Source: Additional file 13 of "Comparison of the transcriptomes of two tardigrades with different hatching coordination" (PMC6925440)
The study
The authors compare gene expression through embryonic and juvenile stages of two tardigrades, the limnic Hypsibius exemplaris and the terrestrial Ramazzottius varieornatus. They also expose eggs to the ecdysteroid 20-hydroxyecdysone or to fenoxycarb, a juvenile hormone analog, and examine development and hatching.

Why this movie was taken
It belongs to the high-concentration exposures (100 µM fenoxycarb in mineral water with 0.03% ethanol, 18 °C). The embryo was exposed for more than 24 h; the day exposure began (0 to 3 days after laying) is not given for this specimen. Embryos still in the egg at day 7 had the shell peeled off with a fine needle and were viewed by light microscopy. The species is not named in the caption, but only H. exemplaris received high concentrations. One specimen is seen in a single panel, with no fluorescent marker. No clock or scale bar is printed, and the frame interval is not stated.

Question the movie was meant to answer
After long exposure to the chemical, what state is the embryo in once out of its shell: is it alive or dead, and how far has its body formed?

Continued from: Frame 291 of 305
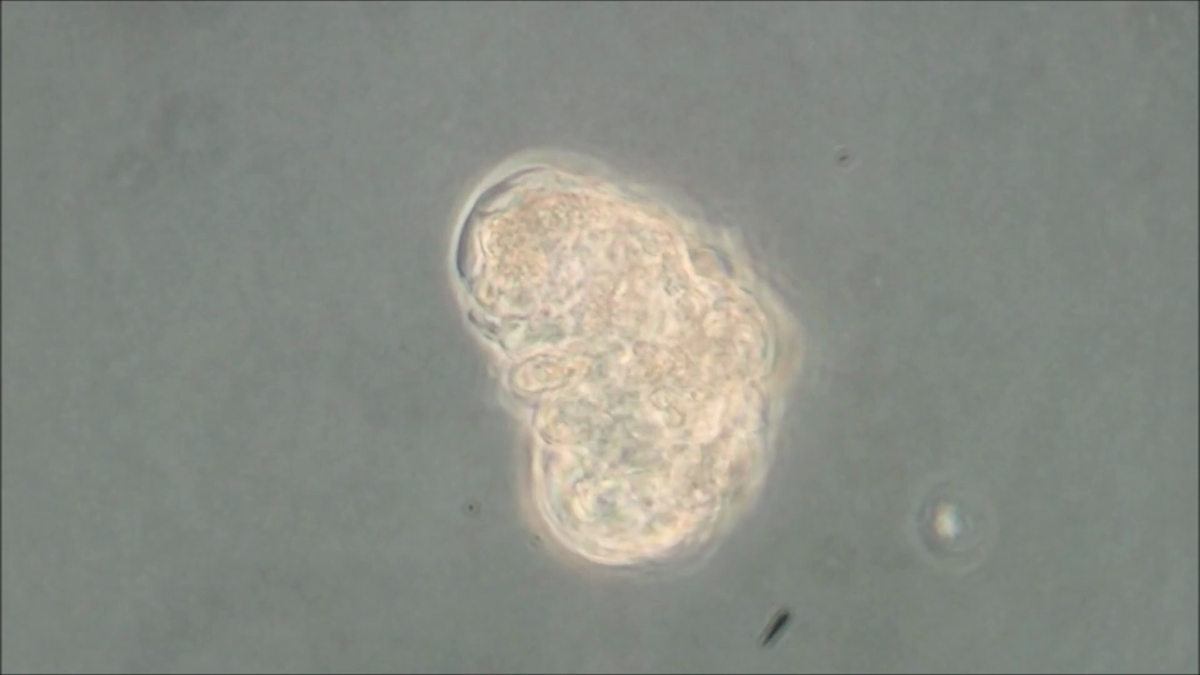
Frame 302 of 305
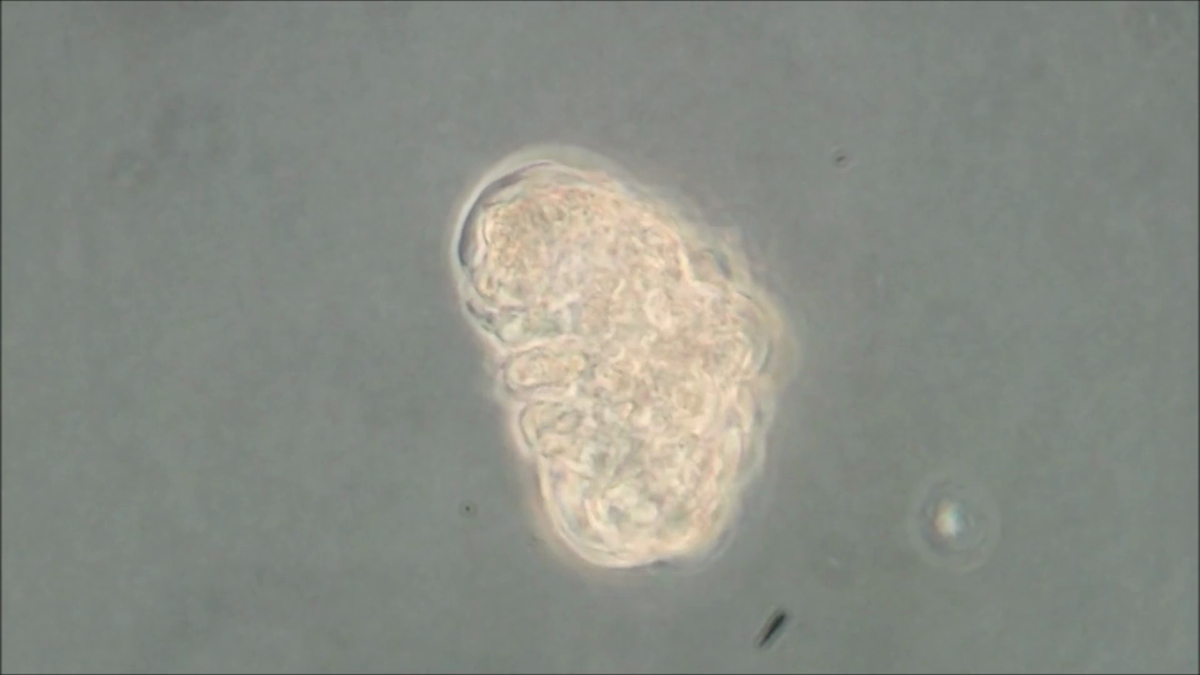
The embryo narrows its far half, away from the rounded end, by up to about a tenth while pushing limb lobes into the notch on the inner flank, so it is still moving near the end of the recording. The second lobe emerges slowly, then clearly juts outward in the last few steps, and the middle leg ahead of it lengthens into a distinct oval. At the same time the outer flank of the far half draws inward and its edge becomes scalloped. Body-wall muscles there are probably contracting or twisting the trunk, driving fluid into the soft legs. Some roll probably contributes, since parts of both flanks shift the same way and new internal detail comes into view.

At the far end's tip a pale hook-like point shows again for a few frames and then fades, at the same place as the earlier dark hooks, so the claw there is probably still moving, now out of focus. The rounded end and the free particle barely move, so this is local activity, not drift. The two stacked lobes are the middle leg and probably the leg behind it, held in without clear claws. The embryo appears alive with well-formed limbs; its feeding apparatus remains unresolved.

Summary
This tardigrade embryo, probably *Hypsibius exemplaris*, moves by muscles pulling on soft cuticle, while body-fluid pressure probably pushes the legs back out. No frame interval is given, so times are frame numbers. At frame 1 it is squat and bunched but already has limb lobes and hardened claws. By frames 21-45 its rounded end leans away from the clawed flank and three clawed legs on that flank move separately. The middle leg withdraws over frames 48-53, is thrust back out by frame 61 and held to frame 91, and cycles again by frame 127. Over frames 127-149 neighbouring legs work on different schedules.

The trunk lengthens by about 5% by frame 175, then bends toward the clawed flank by frame 189, shortening after frame 197. It loses about 13% of its length between frames 189 and 253. The curl is held through frame 291 while a lobe on the outer flank bulges, flattens and bulges again. Claw-like hooks poke briefly from the end opposite the rounded one around frames 120-124, 191-196, 233-234, 260 and, faintly, 298-301. At frame 302 the middle leg and the lobe behind it sit in the inner notch. Some apparent motion is drift, roll or focus; independent leg movement and bending against a nearly stationary free particle are the stronger evidence.

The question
The embryo is alive: repeated, reversible leg movements and trunk bending, shown best across frames 48-53, 53-91, 91-127 and 189-253, are hard to get from drift. Its body is well advanced, with segmental limb lobes, hardened claws on three legs of one flank and on at least one leg of the other (frames 1-48), probable claws at the far end, and working muscle, probably under nerve control. The far-end claws would fit a backward-turned fourth leg pair [PMC6837179], making the rounded end the head. However, fine converging lines and bright paired strands inside that same far end could be mouthparts, and a leg of the hidden flank could carry the claws, so head and tail are not settled. All four leg pairs, a mouth tube, stylets and pharynx were not confirmed. The movie therefore answers survival clearly and body formation partly. One specimen without an untreated comparison cannot show that fenoxycarb delayed hatching or altered its form, or that it could have hatched unaided.

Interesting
First, a transparent cuticle repeatedly stands away from tissue at the rounded end, clearly at frame 302. It could be loose or partly shed cuticle, faulty attachment, or swelling or damage after shell removal. Moderately sure of the gap, unsure of its cause. Test with chitin staining and electron microscopy, comparing peeled, untreated siblings.

Second, legs work although the embryo was still in its egg at day 7. Perhaps hatching fails at another step, such as shell piercing or weakening, or is only late; in a radiation study of this species complex, hatching ranged over days 4 to 10 [PMC4514856]. Fairly sure of the movement, speculative about the block. Test by filming exposed and control eggs through hatching, then following peeled embryos.

Third, no feeding apparatus was resolved with confidence despite visible claws, although converging lines (frames 21-45) and bright paired strands (about frames 175-195) in the far end are candidates. Head structures may be lagging, malformed or simply hidden by granules, so confidence in a defect is low. Tardigrade stylets contain calcium carbonate, so polarised light, with focal stacks of flattened specimens, could settle this and show which end is the head.

